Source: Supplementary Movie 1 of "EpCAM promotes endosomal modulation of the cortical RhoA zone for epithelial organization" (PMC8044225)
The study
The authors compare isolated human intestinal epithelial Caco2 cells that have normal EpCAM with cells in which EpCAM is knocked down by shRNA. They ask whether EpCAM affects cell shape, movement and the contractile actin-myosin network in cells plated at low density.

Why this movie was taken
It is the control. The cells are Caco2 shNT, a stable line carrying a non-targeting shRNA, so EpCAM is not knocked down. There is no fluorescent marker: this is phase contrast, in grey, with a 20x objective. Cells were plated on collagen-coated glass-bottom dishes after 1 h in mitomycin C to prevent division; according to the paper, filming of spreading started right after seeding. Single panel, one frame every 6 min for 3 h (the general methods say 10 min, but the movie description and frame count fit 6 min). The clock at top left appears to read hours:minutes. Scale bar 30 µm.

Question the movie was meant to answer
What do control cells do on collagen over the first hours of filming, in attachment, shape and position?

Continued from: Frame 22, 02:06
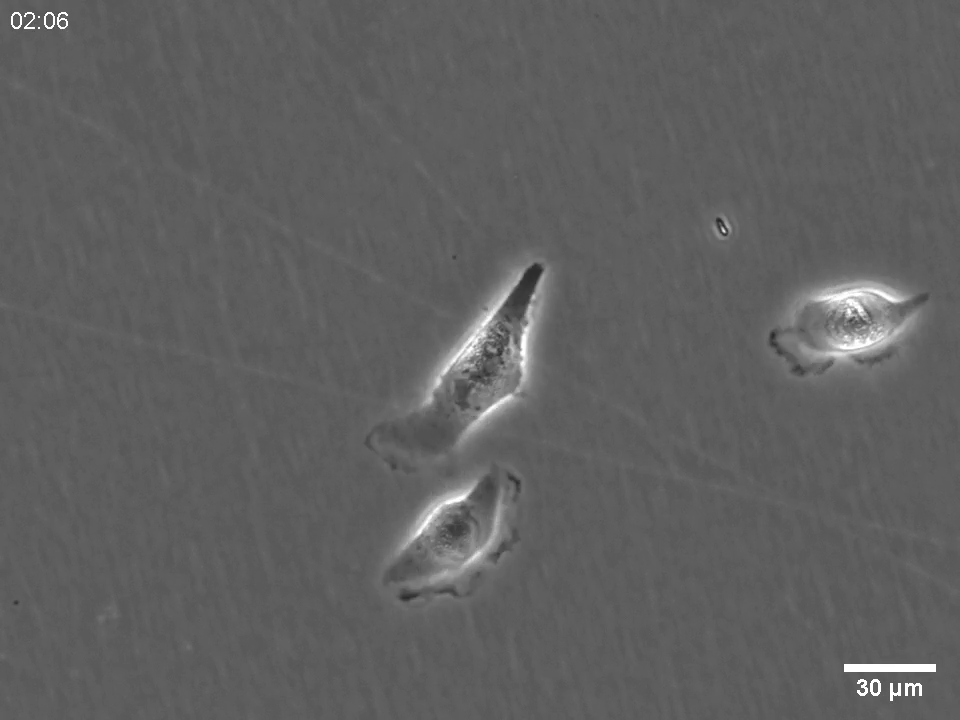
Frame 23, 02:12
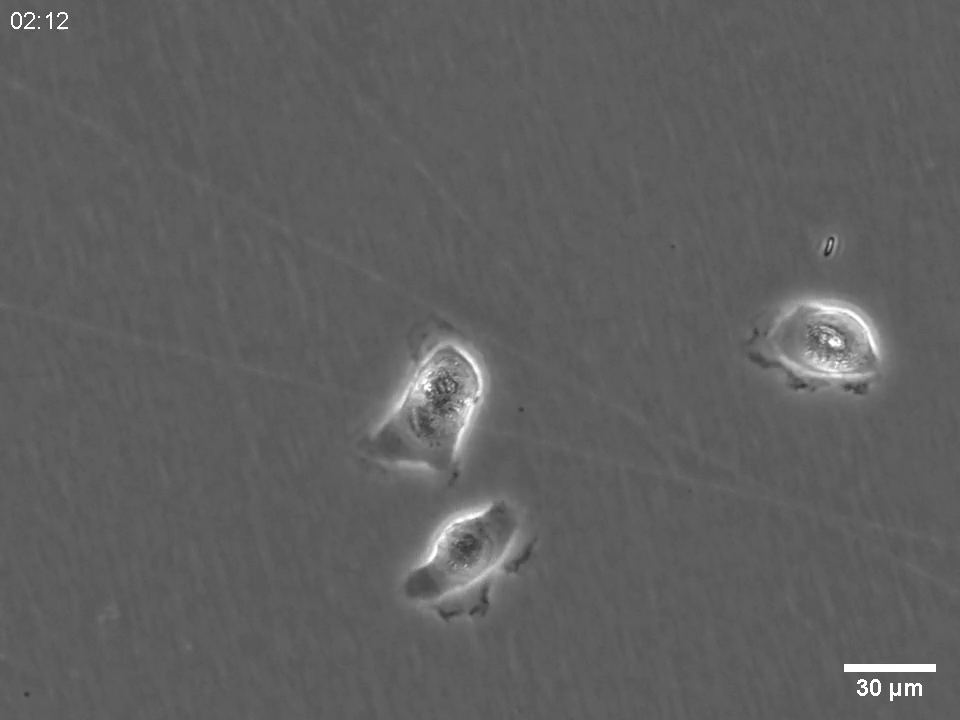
The formerly round cell releases its stretched tail and shortens abruptly, from about 80 to 45 µm. The upper end pulls in about 37 µm within one frame interval, at least 6 µm/min, while the body shifts about 18 µm down and left. Such rapid shortening fits adhesion failure followed by elastic recoil and myosin contraction. The lower-left tip barely advances, so the body catches up rather than the front pushing ahead. The lower lamella loses its broad ruffled rim and becomes a steep concave edge between two corners, while a faint ruffled lamella opens beside the new upper end. The lower end's dominance I described is therefore not secure; lowered tension at the freed rear may permit protrusion there.

The partner draws in both ends, probably by similar release, and moves about 7 µm behind its ruffled front.

The solitary cell keeps about 1.8 µm/min down and left. Its tail is gone, supporting a temporary adhesion, and ruffles again line the whole lower side.

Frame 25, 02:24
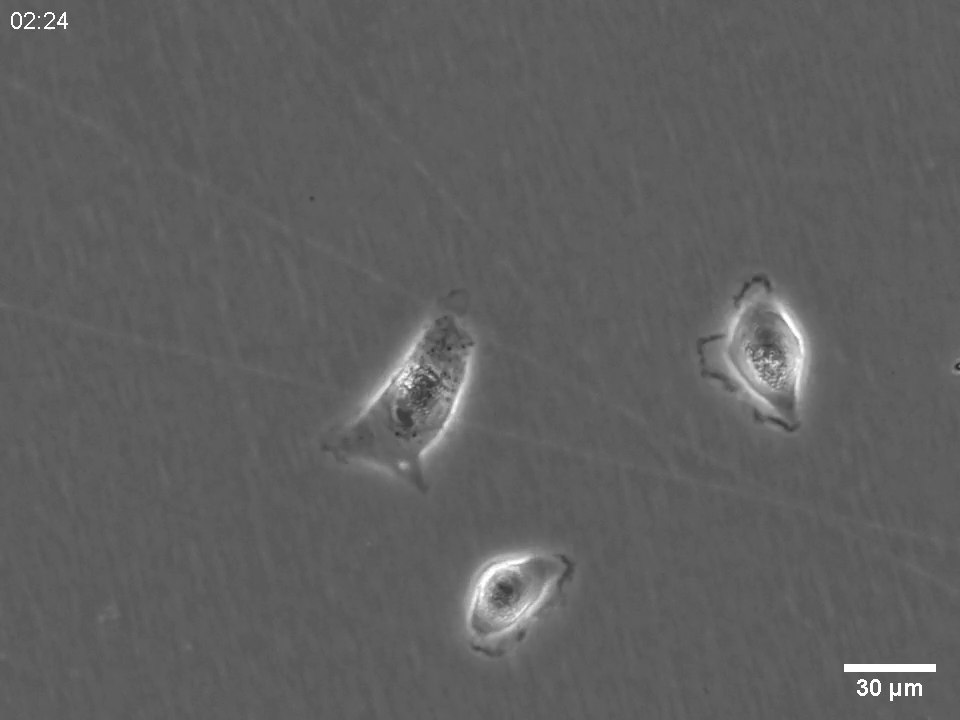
The formerly round cell spreads again at its freed rear, supporting the idea that lost tension there permits protrusion. By 02:18 the steep, bright upper end has flattened and granules have moved into it, and by 02:24 a small faint lamella extends beyond. The lower-left end also advances about 13 µm, leaving the cell roughly 65 µm long with a concave edge between two lower corners. Its body drifts about 8 µm, mostly left, so these competing ends, probably anchored by adhesions, cost it net travel.

The partner speeds up to about 1.6 µm/min down and right, consistent with its ends no longer holding it back. Its front ruffles shrink in the middle but persist at both ends, perhaps beginning another split.

The solitary cell turns mainly leftward at about 1.7 µm/min. It stretches a narrow rear tail at 02:18, then loses that extension by 02:24, probably through adhesion release. Ruffles now form separate fronts at its left side and both ends.

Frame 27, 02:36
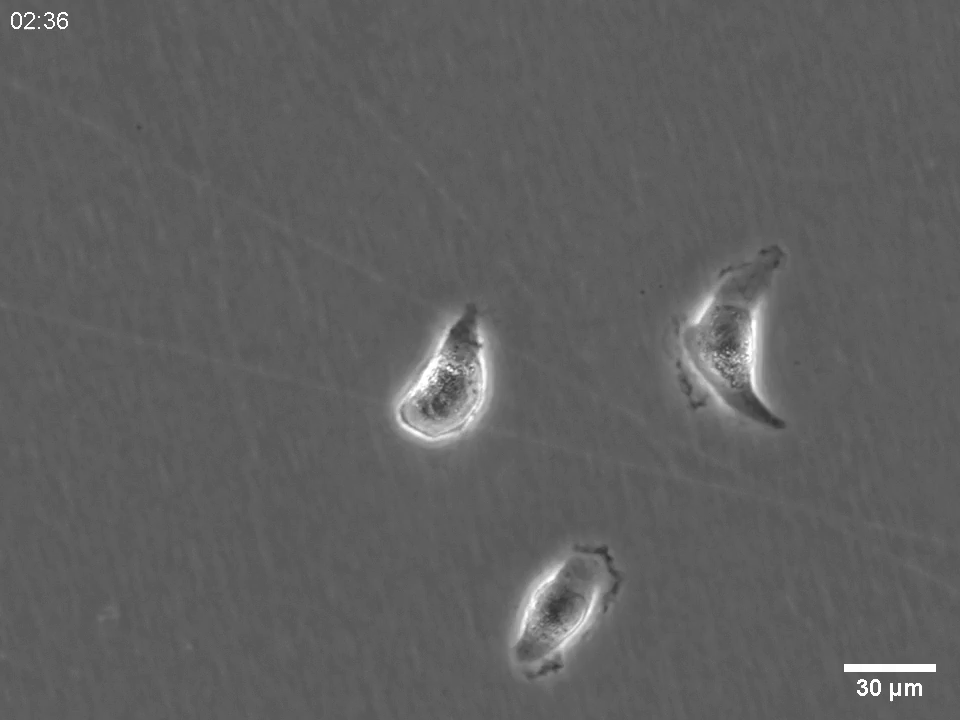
The formerly round cell loses its lower-left anchor and collapses into a compact teardrop. By 02:30 its lower side is drawn into a steep notch while the left corner becomes a narrow, ruffle-tipped arm. By 02:36 that arm has retracted about 30 µm, roughly 5 µm/min, leaving a smooth, bright, rounded edge. The body shifts about 9 µm right, toward the end that held. Adhesion failure followed by actomyosin contraction probably explains this, as in the earlier release at the opposite end. The upper end stays nearly fixed but narrows into a dark tail, so its renewed spreading was brief.

The partner keeps about 1.5 µm/min, now mainly rightward. Its front does split: the upper-right lobe widens into a ruffled fan while the lower ruffles shrink to a small patch.

The solitary cell slows to about 1.1 µm/min as it stretches into a crescent. Its lower end loses its ruffles and becomes a nearly stationary tail, while the upper end extends with ruffles, so lagging adhesions and divided fronts may be restraining it.

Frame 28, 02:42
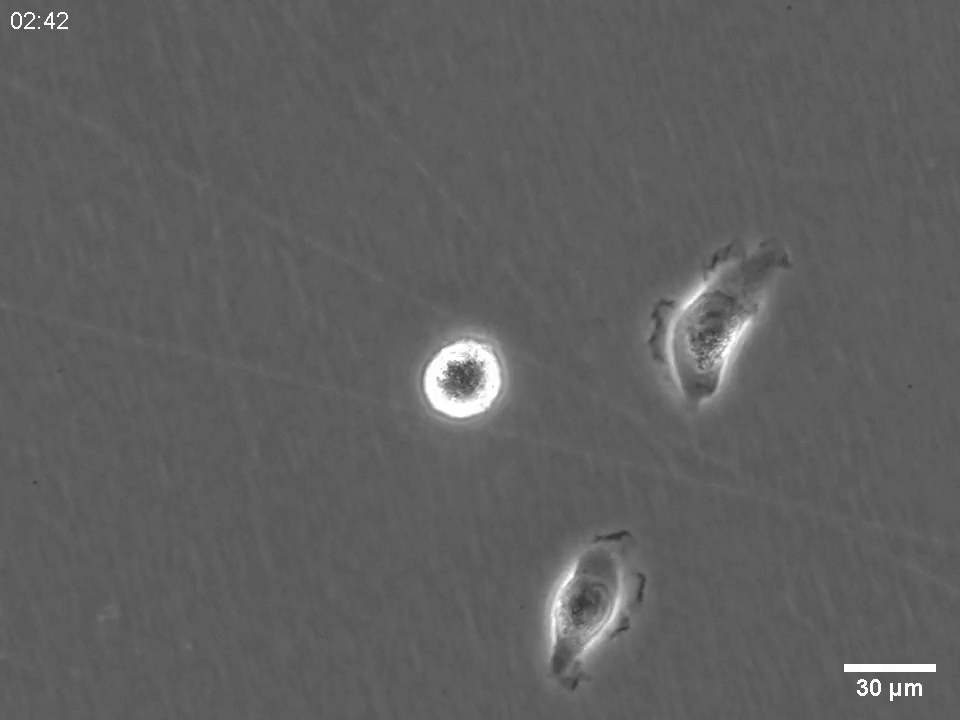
The formerly round cell rounds up completely, reversing more than two and a half hours of spreading. The upper tail, its last spread end, pulls in about 11 µm within one frame, and the 45 µm teardrop becomes a smooth, very bright sphere about 25 µm across, with its granules gathered centrally. Two processes could do this. At mitotic entry, CDK1 signalling dismantles integrin adhesions while cortical actomyosin tightens and the cell rounds (PMC9106588); and in interphase cells pulled off their substrate, partial loss of adhesion can itself trigger actomyosin-driven rounding (PMC10165398). The smooth, complete sphere suits mitosis, although mitomycin C was meant to prevent division, and nothing here marks chromosomes or adhesions. No blebs are visible, which argues against overt apoptosis.

The solitary cell frees its lower tail, whose tip sweeps in by about 28 µm, while the upper end hardly moves. Its body advances only about 5–6 µm up and left, still near 1 µm/min, behind separate ruffled fronts, so the release has mainly shortened the rear.

The partner moves about 10 µm rightward. Ruffles reappear along its middle front, so the split was not lasting, and its lower end narrows into a short tail.

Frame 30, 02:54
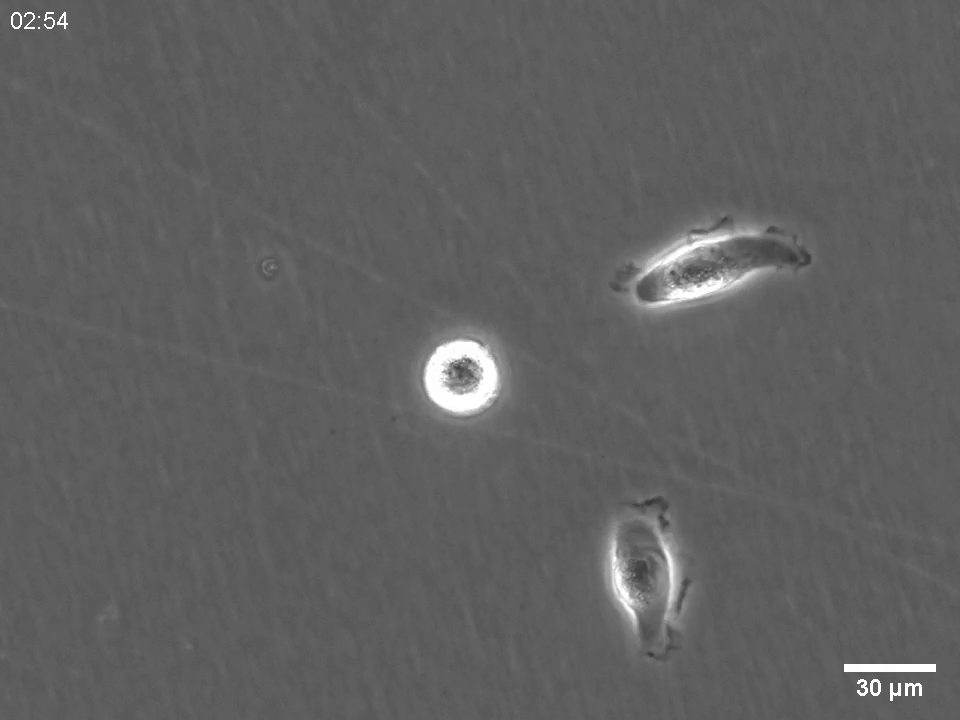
The rounded cell stays a smooth sphere about 25 µm across for these 12 minutes, so losing its last tail was not followed by prompt respreading, unlike its earlier releases. Its position holds within about 1 µm, so some attachment probably remains beneath it. Sustained cortical actomyosin tension could keep it round, as in a mitotic cell before anaphase. No aligned chromosomes or cleavage can be made out, and no blebs appear, so mitosis, mitotic arrest and early injury all stay open.

The solitary cell speeds up to about 1.6–1.7 µm/min after its tail release and now heads mainly upward. Its former lower tail sweeps about 25 µm by 02:48 while the opposite end barely moves, so the cell pivots around that probably better-anchored end into a crescent with a smooth rear and patchy front ruffles.

The partner moves right and upward at about 1.7 µm/min, with no clear change as its tail goes. That tail is gone by 02:48, leaving a compact oval, but by 02:54 the cell has stretched again, with ruffles at both ends, probably from renewed opposing traction.

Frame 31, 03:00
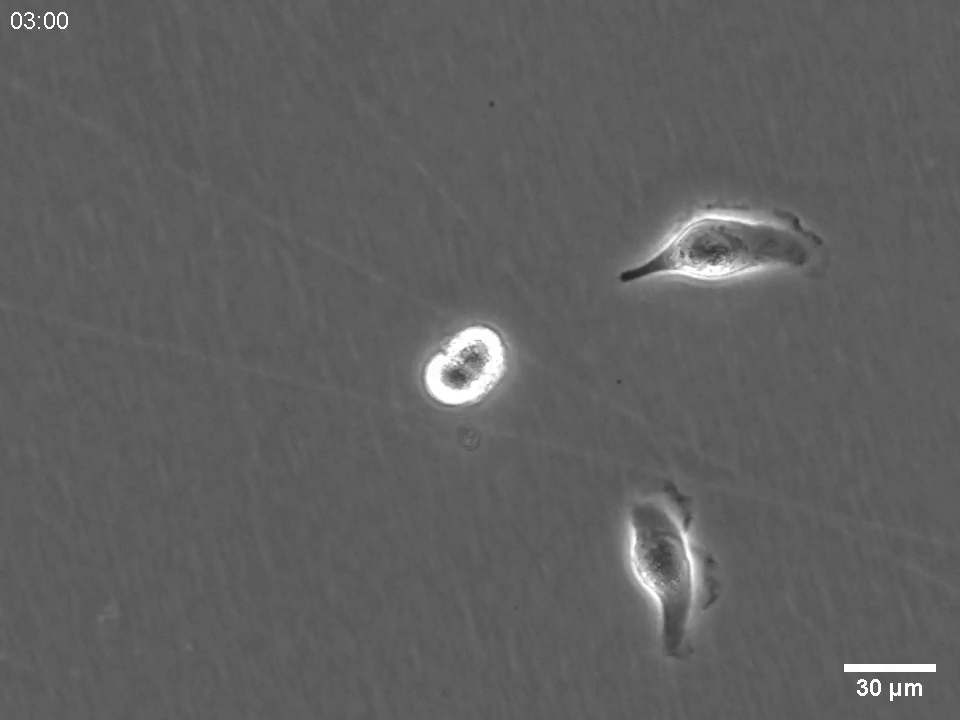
The rounded cell now appears to be dividing, which favours mitosis over the arrest and injury I kept open. Within six minutes the 25 µm sphere lengthens to about 30 µm and narrows to about 20 µm, an indentation cuts in from one flank, and its dark granular centre becomes two masses. This fits anaphase elongation followed by an actomyosin ring starting to constrict, with the furrow ingressing from one side first. The rounding at 02:42 was therefore probably mitotic, with adhesions dismantled rather than simply failing. In HeLa cells, adhesion to the substrate can make a furrow ingress unevenly (PMC4949487), which is one possible reason for the one-sided start. Chromosomes are not resolved and separation is incomplete, but the cell evidently escaped the mitomycin C block, perhaps because it had already replicated its DNA.

The solitary cell moves about 7 µm up and right, slowing to about 1.2 µm/min; its left end loses its ruffles and becomes a thin, probably adherent tail, again a front turned rear and perhaps a new drag. The partner moves about 8 µm right and upward as ruffling concentrates along its right side and its lower end narrows.

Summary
These Caco2 cells appear to move by coupling protrusion to adhesion and contractility. Actin assembly probably builds the ruffled lamellae, collagen adhesions anchor them, and actomyosin tension draws in unsupported ends; none of these molecules is labelled here, but in the study's companion Lifeact film of one control cell, actin concentrates in the protruding lobes and in bundles along concave edges. At 00:00 two touching cells are already flattened and a third is nearly round. The pair separates by 00:12 and both cells migrate, while the round cell spreads to about 60 µm by 00:18. One migrant meets the spread cell at about 00:30; they press together, slide past each other, then separate between 01:30 and 01:48, with another touch or near-touch at 02:00. The other migrant stays alone, moving at about 0.8–2 µm/min as it loops back. Fronts repeatedly lose their ruffles and become tails, whose release lets the bodies catch up or shorten. The initially round cell stays near its starting place, stretches to about 80 µm at 02:00, rounds up at 02:42 and shows a one-sided furrow at 03:00.

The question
Control cells spread on collagen, polarise and stay motile, but they do not settle into one shape or position. The frames from 00:00 to 00:18 show one cell spreading; 01:00, 01:48 and 02:24 show changing fronts, tails and crescent or spindle shapes. Start to end, the former pair are displaced by about 70 µm (the looping cell) and 125 µm, the initially round cell by only about 18 µm. The movie answers shape and position clearly for these three cells. It answers attachment only partly: two had spread before filming, first contact with collagen is unseen, and adhesions are inferred. Three cells cannot define the population, and the movie alone cannot show what EpCAM does. In one companion EpCAM-depleted film, a cell spreads as a broad disc and shifts only about 14 µm in 3 h, but in another a cell breaks symmetry into a C shape and moves, so these examples do not give a simple contrast.

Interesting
First, the cell that rounds at 02:42 furrows at 03:00 despite mitomycin C. It may have replicated its DNA before treatment. I am fairly confident it is dividing, though completion is unseen. Longer filming with a DNA dye and a cell-cycle reporter would test this, and would show whether rounding confounds spreading measurements.

Second, the division axis lies within about 15° of the cell's long axis at 02:24. Retained adhesions or retraction fibres may orient the spindle, but chromatin signals can also align it with the interphase axis without a fixed adhesive cue (PMC7521479). Confidence is low: one cell would match this well by chance about one time in six. Plating on patterned collagen with labelled tubulin and chromosomes would test it.

Third, fronts often become stationary tails after losing their ruffles. In the solitary cell, speed rises from about 0.8 to 1.5 µm/min as rear tails release (01:18–01:36) and from about 1 to 1.7 µm/min after the release at 02:42, but the arm lost by 01:06 brings no gain. Adhesion turnover may therefore set speed and turning only in part. The sequence is well supported, the cause only moderately. Imaging paxillin with actin or myosin, with traction-force measurements and local laser release of tails, would test it.

